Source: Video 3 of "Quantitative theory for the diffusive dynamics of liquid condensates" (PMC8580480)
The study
The authors combine phase-separation theory with fluorescence recovery after photobleaching (FRAP) of droplets in vitro, to measure how molecules diffuse inside liquid condensates and exchange with their surroundings. There are no cells.

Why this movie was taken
It is the example for one of two synthetic coacervate systems, poly-L-lysine with ATP (PLYS/ATP), doped with 1% v/v FITC-labelled polylysine (shown blue to cyan; brightness reports unbleached labelled polylysine). The whole droplet was bleached; the film starts after a short lag. Left: spinning-disk confocal image at droplet midplane, scale bar 5 µm. Middle: intensity averaged around the droplet centre against radial distance (coloured line), with a fit of a diffusion equation inside the droplet, Eq. (1) (black), which uses the measured boundary intensity; the dashed grey line marks an intensity offset present at the start. Right: the same data with the full model, Eq. (6) (black), covering inside and outside; data near the droplet edge are left out. Frames are 0.07 s apart; the printed clock runs from 1.40 to 18.9 s.

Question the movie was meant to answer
How does fluorescence inside the droplet change in space and time after bleaching, and how do the two models' curves compare with the measured profiles?

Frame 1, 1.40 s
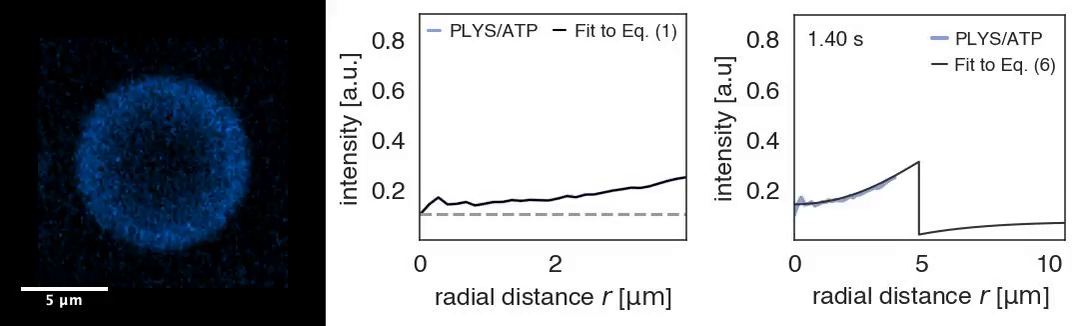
The system is a complex coacervate: positively charged polylysine chains and negatively charged ATP condense into a dense liquid droplet, about 10 µm across, that coexists with a dilute solution. Chains are not locked in. They diffuse within the dense phase and cross the interface both ways, so the composition can hold steady while individual molecules turn over. The FITC-labelled chains are a tracer for this exchange. Because the whole droplet was bleached, recovery should need unbleached chains to arrive from outside, cross the interface and spread inward as bleached ones leave. The time course can therefore report on diffusion inside, supply from outside and any interfacial resistance.

At 1.40 s, unbleached polylysine already forms a rim around a dark core, rising from about 0.15 near the centre to 0.25 at 4 µm. This probably reflects entry during the lag, though uneven bleaching could contribute. The core sits just above the dashed offset, so few labelled chains have reached it; what makes up the offset itself, incomplete bleaching or a fast recovery before filming, is not shown. Eq. (1) traces even the noise in the data, as expected if this profile is its starting condition, so the match is not yet a test. Eq. (6) infers roughly 14-fold enrichment of label across the boundary and a depleted layer outside, which is not compared with data here.

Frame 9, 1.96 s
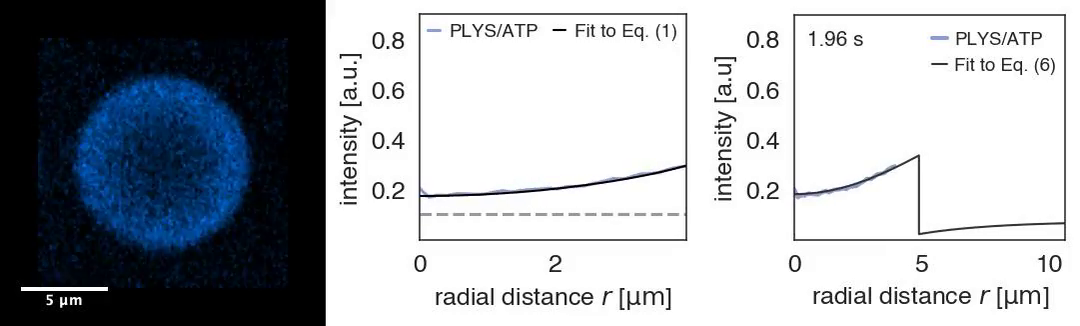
Unbleached polylysine keeps entering the droplet and spreading inward, so the whole interior gains label. In 0.56 s the profile rises from about 0.15 to 0.18 near the centre and from 0.25 to 0.30 at 4 µm. The core stays darkest while the droplet keeps its size, as expected if bleached and unbleached chains swap without net growth. Centre and outer region rise together, so diffusion already links them. The curvature and rate of rise suggest an internal diffusion coefficient of very roughly 1.5 µm²/s, my estimate for a spherical droplet.

The modelled inner edge climbs only from about 0.31 to 0.34, so the boundary fills gradually. Slow supply through the dilute phase probably contributes, but interfacial resistance could look similar.

Eq. (1) is now smooth and follows the data, supporting the view that its first curve was the starting condition. Eq. (6) fits about as well. Wiggles near the centre are mostly noise from averaging few pixels.

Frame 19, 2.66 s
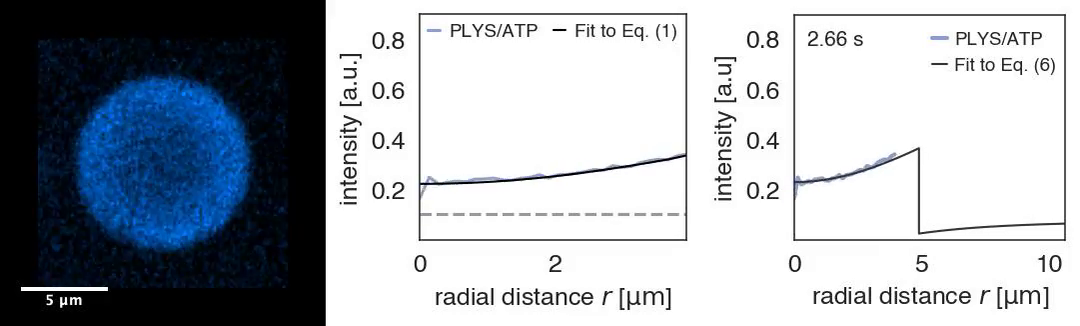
Unbleached polylysine is now reaching the core about as fast as the outer droplet. Over 0.70 s the profile rises from about 0.18 to 0.225 near the centre and from 0.30 to 0.34 at 4 µm, so the centre-to-outer difference barely changes. The core is still darkest, so chains keep diffusing inward down the gradient. If the droplet is nearly spherical, curvature and rate again suggest roughly 1.5 µm²/s, my estimate, which would make internal relaxation take about 1.5 s.

In Eq. (6) the inner edge climbs only from about 0.34 to 0.37 while the depleted layer outside hardly changes. That fits an interior fed steadily by slow transport through the dilute phase, though this layer is inferred and interfacial resistance is not excluded.

Eq. (1) follows the data closely, but it is given the boundary value. Eq. (6) must predict that supply and lies slightly below the outermost data, a small mismatch close to the noise.

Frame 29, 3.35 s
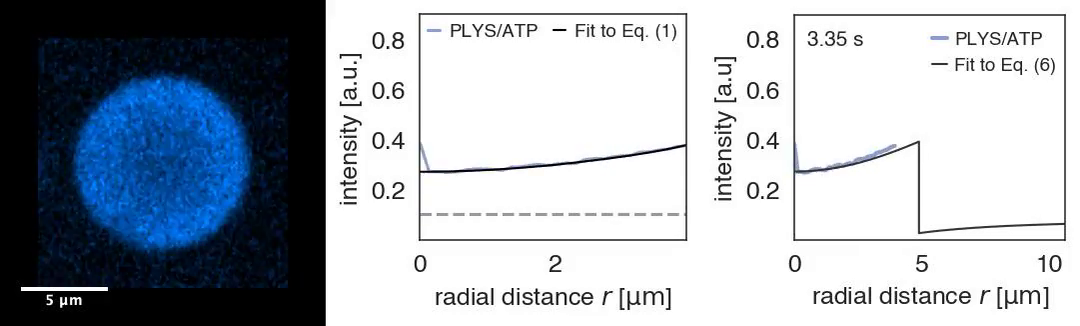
Unbleached polylysine is now building up slightly faster in the core than farther out, so diffusion is starting to even out the droplet while new chains keep entering. Over 0.69 s the profile rises from about 0.225 to 0.275 near the centre and from 0.34 to 0.38 at 4 µm. The centre-to-outer difference eases from about 0.115 to 0.105, close to reading error, but the core is visibly less dark. The remaining inward gradient means supply at the boundary still keeps the outer droplet ahead. Curvature and rate again suggest about 1.5 µm²/s, my estimate.

Eq. (1) still follows the data; the spike at the centre is few-pixel noise. Eq. (6) matches the core but now lies below the outer data by about 0.01 to 0.015. The gap has widened smoothly since the last note, so I would no longer call it noise. The full model probably underestimates the label near the boundary slightly, perhaps because its idealised surroundings underestimate supply, though uneven bleaching or background could contribute.

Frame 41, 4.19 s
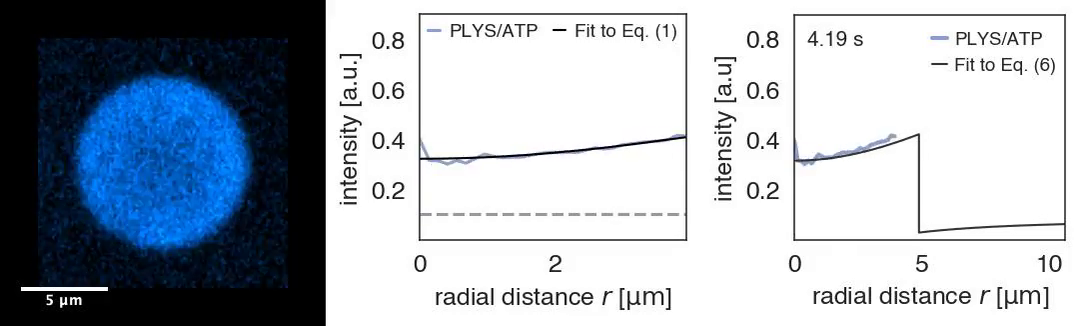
Polylysine diffusion is now clearly evening out the droplet, because the core gains label faster than the outer region. Over 0.84 s the profile rises from about 0.275 to 0.325 near the centre but only from about 0.38 to 0.41 at 4 µm. The centre-to-outer difference falls to about 0.085, confirming the easing that was borderline before. The core remains slightly darker, so unbleached chains still move inward on balance.

A shallower gradient also means less net entry of label: for fixed internal diffusion, the fitted slope implies inflow has dropped by roughly a fifth. Probably the filling boundary sends more unbleached chains back out, weakening the net exchange, whether dilute-phase transport or the interface limits it. Curvature and rate still suggest roughly 1.5 µm²/s, my estimate.

Eq. (1) still follows the data beyond the noisy centre. Eq. (6) nearly matches the core but runs about 0.015 to 0.02 below the outer data, so its shortfall is still growing slightly.

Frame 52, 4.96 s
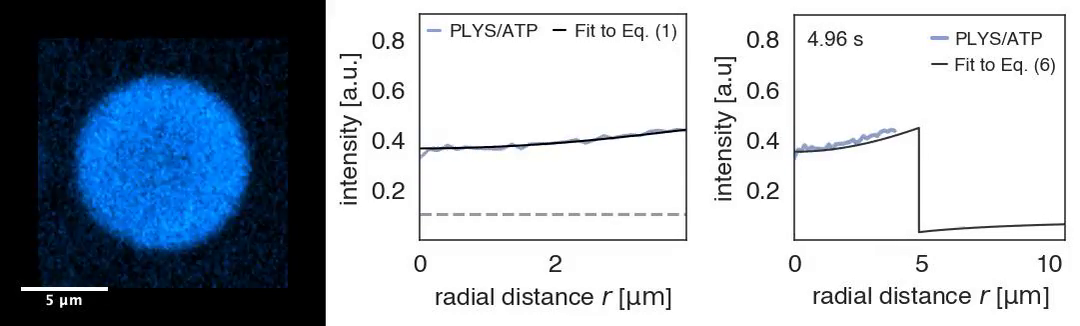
Unbleached polylysine keeps entering while diffusion smooths the droplet further. Over 0.77 s the profile rises from about 0.325 to 0.365 near the centre and from 0.41 to 0.44 at 4 µm, so the centre-to-outer difference shrinks from about 0.085 to 0.073. The core is now only faintly darker, and the droplet keeps its size.

Curvature and rate again give roughly 1.5 to 2 µm²/s, my estimate, so a disturbance inside should relax in about 1.5 s. A gradient left only by bleaching should therefore be fading fast. The shallow one that remains is probably maintained by continuing entry at the boundary, so supply increasingly sets the pace, whether limited by the dilute phase or the interface.

Eq. (1), given the measured boundary, follows the data. Eq. (6) has its inner edge climb from about 0.42 to 0.45 but still runs about 0.02 low in the outer droplet and slightly low nearer the core, consistent with modestly underestimated supply.

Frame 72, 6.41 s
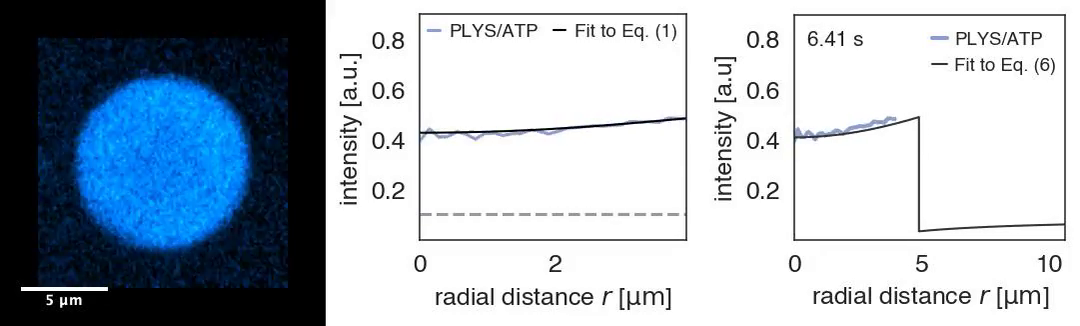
Polylysine exchange has become slower overall, with supply at the boundary now probably setting the pace. Over 1.45 s the profile rises from about 0.365 to 0.43 near the centre and from 0.44 to 0.487 at 4 µm, so both regions gain label more slowly per second than in the last interval. The centre-to-outer difference narrows from about 0.073 to 0.057, and the core is barely darker than the rest.

This interval tests the earlier idea that entry maintains the gradient. It spans about one internal relaxation time, so a gradient left only by bleaching should have fallen to roughly a third, yet it lost only about a fifth. Unbleached chains must therefore still be entering. That does not separate dilute-phase transport from interfacial resistance.

Eq. (1) tracks the data, apart from few-pixel flicker at the centre. Eq. (6) raises its inner edge to about 0.49 but stays about 0.02 low in the outer droplet, so its shortfall is steady.

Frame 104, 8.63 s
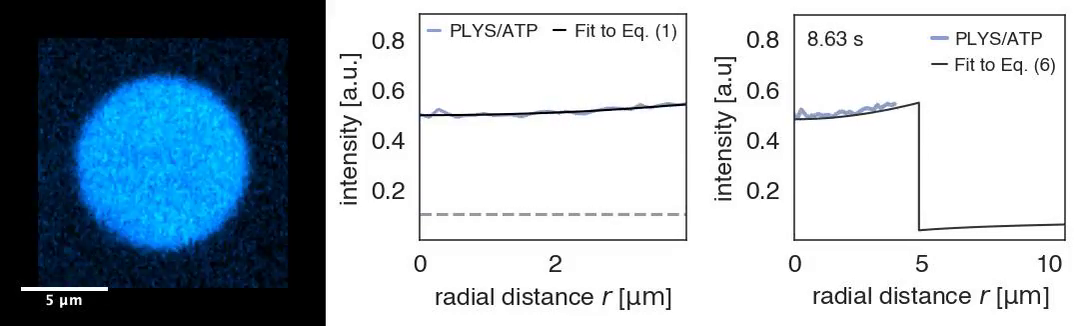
Polylysine exchange keeps slowing while the interior stays nearly mixed. Over 2.22 s the profile rises from about 0.43 to 0.50 near the centre and from 0.487 to 0.543 at 4 µm, slower per second than before in both regions. The centre-to-outer difference shrinks from about 0.057 to 0.043, leaving the core hardly distinguishable by eye.

The gradient and filling rate are falling nearly in proportion, as expected when internal diffusion adjusts quickly to a declining net supply; their ratio again gives about 1.5 µm²/s, my estimate. A leftover bleaching gradient should have dropped to about a quarter, yet three quarters remains, so entry still maintains it. As the droplet fills, more unbleached chains probably return outward, weakening net uptake, but dilute-phase and interfacial limits remain indistinguishable here.

Eq. (1) follows the data. Eq. (6) raises its inner edge to about 0.55 and stays roughly 0.01 to 0.015 low throughout, so its shortfall has begun to shrink: the modelled droplet is now filling slightly faster than the real one.

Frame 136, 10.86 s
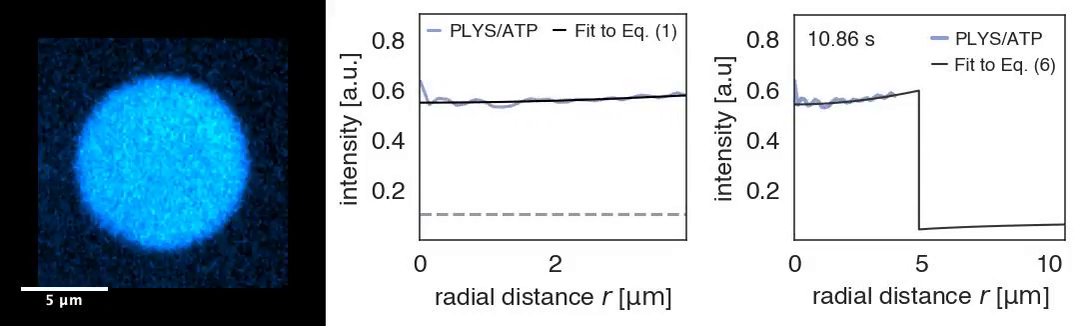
The polylysine droplet keeps filling with unbleached chains, but net uptake slows again as its interior becomes more uniform. Over 2.23 s the profile rises from about 0.50 to 0.55 near the centre and from 0.543 to 0.58 at 4 µm, roughly a quarter to a third slower per second than before. The centre-to-outer difference falls to about 0.03, still consistent with about 1.5 µm²/s, my estimate. Mixing thus keeps pace with a fading supply, as expected if more unbleached chains now return outward while bleached ones become scarcer. The droplet's size is unchanged, so this remains exchange, not growth.

Eq. (1) follows the data apart from jitter near the centre. Eq. (6) raises its inner edge to about 0.60 and now nearly overlies the data. The overlap is not a sign that its supply term has come right: the model closed the gap by gaining label faster than the real droplet over this interval. Its predicted uptake is therefore slowing less than the measured one, perhaps because the real surroundings are running low on unbleached chains, although slight imaging bleaching could also hold the data down.

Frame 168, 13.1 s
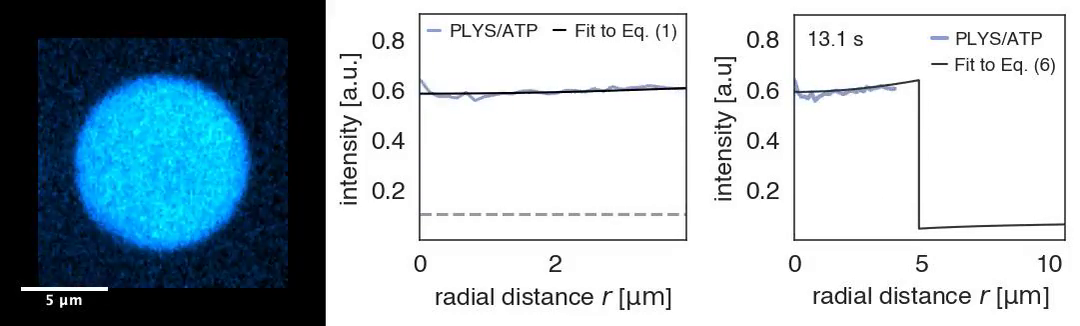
The polylysine droplet is still taking up unbleached chains, but more slowly, and its interior is now almost evenly mixed. Over 2.24 s the profile rises from about 0.55 to 0.585 near the centre and from 0.58 to 0.61 at 4 µm, again slower per second than before. The remaining centre-to-outer difference, about 0.025, is close to reading error, but with this filling rate it still fits about 1.5 µm²/s, my estimate.

Eq. (1), given the measured boundary, still follows the data. Eq. (6) raises its inner edge to about 0.64 and now runs about 0.01 above the data. The mismatch has changed sign, so the full model recovers slightly too slowly early and too quickly late. Net uptake is probably falling faster than its idealised surroundings allow, perhaps because the nearby pool of unbleached chains is limited; slight bleaching during imaging could look the same.

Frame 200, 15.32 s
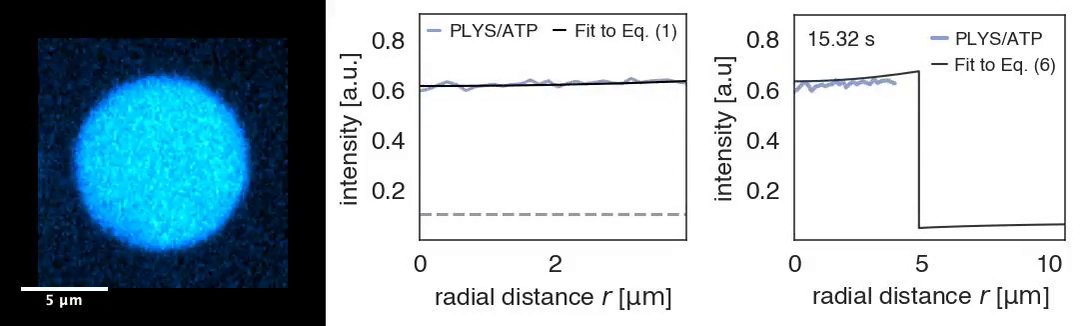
The polylysine droplet keeps gaining unbleached chains, but slowly, and diffusion now holds its interior almost uniform. Over 2.22 s the profile rises from about 0.585 to 0.615 near the centre and from 0.61 to 0.635 at 4 µm. That is slightly slower per second in the core and about unchanged farther out. The remaining difference, about 0.02, is at reading error but still fits about 1.5 µm²/s, my estimate. Size holds steady, so exchange continues without visible growth.

Eq. (1), given the measured boundary, follows the data. Eq. (6) raises its inner edge to about 0.675 and its overshoot widens to roughly 0.025 farther out, now with a smaller excess in the core, so the sign change noted last time was real. Actual net gain is falling faster than the full model predicts. A limited surrounding pool or imaging bleaching remain possible causes. Bleaching would leave a gradient about 0.01 steeper than filling alone requires, too small to resolve here.

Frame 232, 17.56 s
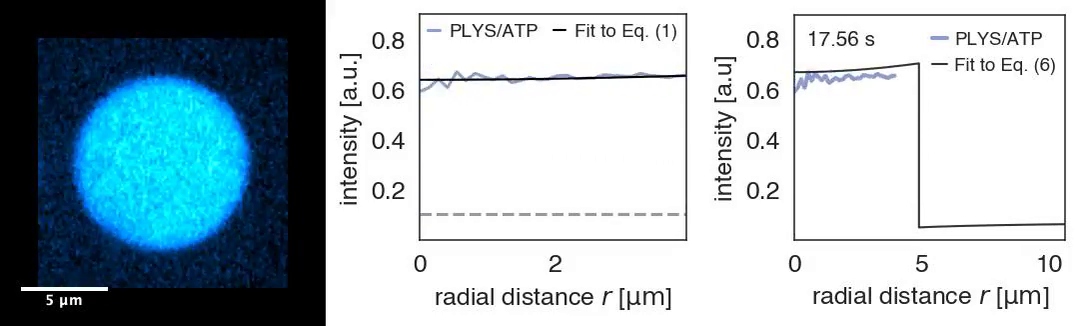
The polylysine droplet still gains unbleached chains, now almost uniformly, because internal diffusion spreads each new supply about as fast as it arrives. Over 2.24 s the profile rises from about 0.615 to 0.64 near the centre and from 0.635 to 0.66 at 4 µm, similar to or slightly slower than the last interval. The residual difference of about 0.02 is at reading error but still fits about 1.5 µm²/s, my estimate. There is no plateau yet, so this recovery gives no evidence for or against a trapped, immobile fraction.

Eq. (1), given the measured boundary, still follows the data apart from few-pixel noise at the centre. Eq. (6) raises its inner edge to about 0.705 and now overshoots by roughly 0.03 to 0.035 throughout. Because the excess is nearly uniform, it probably reflects how much label the droplet holds rather than how fast chains mix inside. A limited surrounding pool or imaging bleaching could both cause that.

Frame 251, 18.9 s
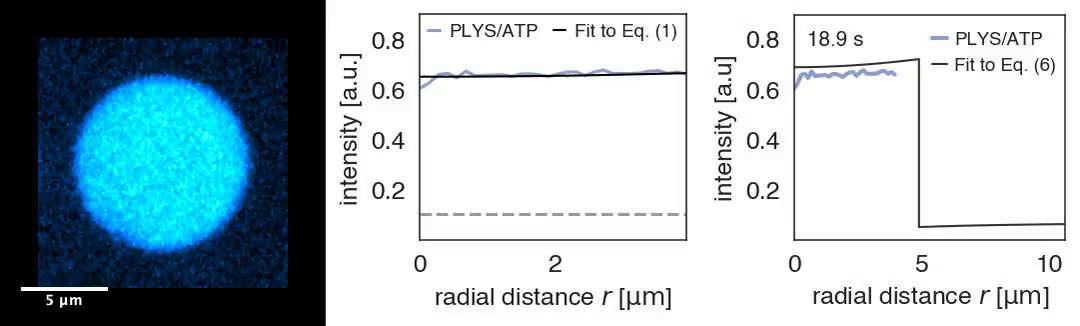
The polylysine droplet gains only a little more label as the film ends, and its interior is mixed almost to the limit of measurement. Over 1.34 s the fitted profile rises by about 0.01, from 0.64 to 0.65 near the centre and from 0.66 to nearly 0.67 at 4 µm. This gain is near reading error but continues the slowing trend; centre dips and spikes are few-pixel noise. Across the film, the core climbs from about 0.15 to 0.65 while the centre-to-outer difference falls from about 0.1 to 0.015, with no visible growth. Chains therefore remain mobile and exchange, mixing within seconds while filling takes longer, probably limited by boundary supply.

Eq. (1), given the boundary intensity, follows the data throughout. Eq. (6) reaches about 0.72 at its inner edge and still overshoots, by roughly 0.03 to 0.04. It captures the main course but predicts late supply less well. These frames cannot separate limited supply from imaging bleaching, or dilute-phase transport from interfacial resistance.

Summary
Polylysine and ATP form a dense liquid droplet whose chains diffuse inside and exchange with the dilute phase. Bleaching makes that turnover visible. At 1.40 s, unbleached polylysine already forms a rim around a dark core, rising from about 0.15 near the centre to 0.25 at 4 µm, probably from entry during the lag. Until about 3 s the whole interior gains label together. From 3.35 to 6.41 s the core catches up, and the centre-to-outer difference falls from about 0.105 to 0.06. Afterwards the gradient fades slowly, probably maintained by continuing entry, as filling slows. By 13.1 s the droplet is almost evenly mixed, and at 18.9 s it holds about 0.65 to 0.67, still rising at about 0.01 per second. The droplet keeps its size, so bleached and unbleached chains probably exchange without net growth. I estimate internal diffusion at 1.5 to 1.6 µm²/s, one value serving the whole film, so mixing takes about 1.5 s while filling takes several times longer, probably limited by boundary supply. The surroundings also brighten, by roughly a tenth of the droplet's rise and in step with it, from refilling dilute phase or spread droplet light.

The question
Fluorescence first recovers from the edge inward (1.40 to 3.35 s), then evens out (6.41 s) and rises almost uniformly (13.1 to 18.9 s). The movie answers this part clearly. Eq. (1) follows the profiles throughout, to within about 0.01 apart from few-pixel noise at the centre. Its first curve is the starting condition, and it is given the measured boundary, so it tests internal diffusion only. Eq. (6) must also predict supply. It captures the main course but falls below the outer data by about 0.015 at 3.35 s and 0.02 from about 5 to 6.4 s, crosses near 10.6 s, and overshoots by 0.03 to 0.04 at 18.9 s. The comparison is clear, but the cause of the mismatch is only partly answered.

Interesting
1. The full model's error changes sign and becomes nearly uniform across the interior. The study's films of PGL-3 and CMD/PLYS droplets show the same low-then-high pattern, so it is probably not peculiar to this droplet. The real pool of label may be limited, or imaging may bleach the droplet. I am fairly sure of the pattern, unsure of the cause. Imaging an unbleached droplet, varying laser exposure and comparing isolated with crowded droplets would test this.

2. A shallow inward gradient outlasts several internal relaxation times, suggesting that supply sets the late pace. I am moderately sure early on, less so after 13 s, when it nears reading error. Varying droplet size would help: theory for condensate exchange gives a filling time that scales with radius squared if the dilute phase limits supply, but with radius if the interface does [PMC13645380]. Bleaching a small central spot would measure mixing separately.

3. Eq. (6) holds the inside-to-outside ratio at the boundary near 14 throughout. I infer that it treats the interface as locally equilibrated and puts the supply limit in the dilute phase. Its outer level, about 0.06, would then fill the droplet to nearly 0.9, which may be why it overshoots. Confidence in 14 as the true enrichment is low, since the outside is fitted and the offset matters. Calibrated measurements of both phases, at several label fractions, would test it and show whether FITC alters partitioning.

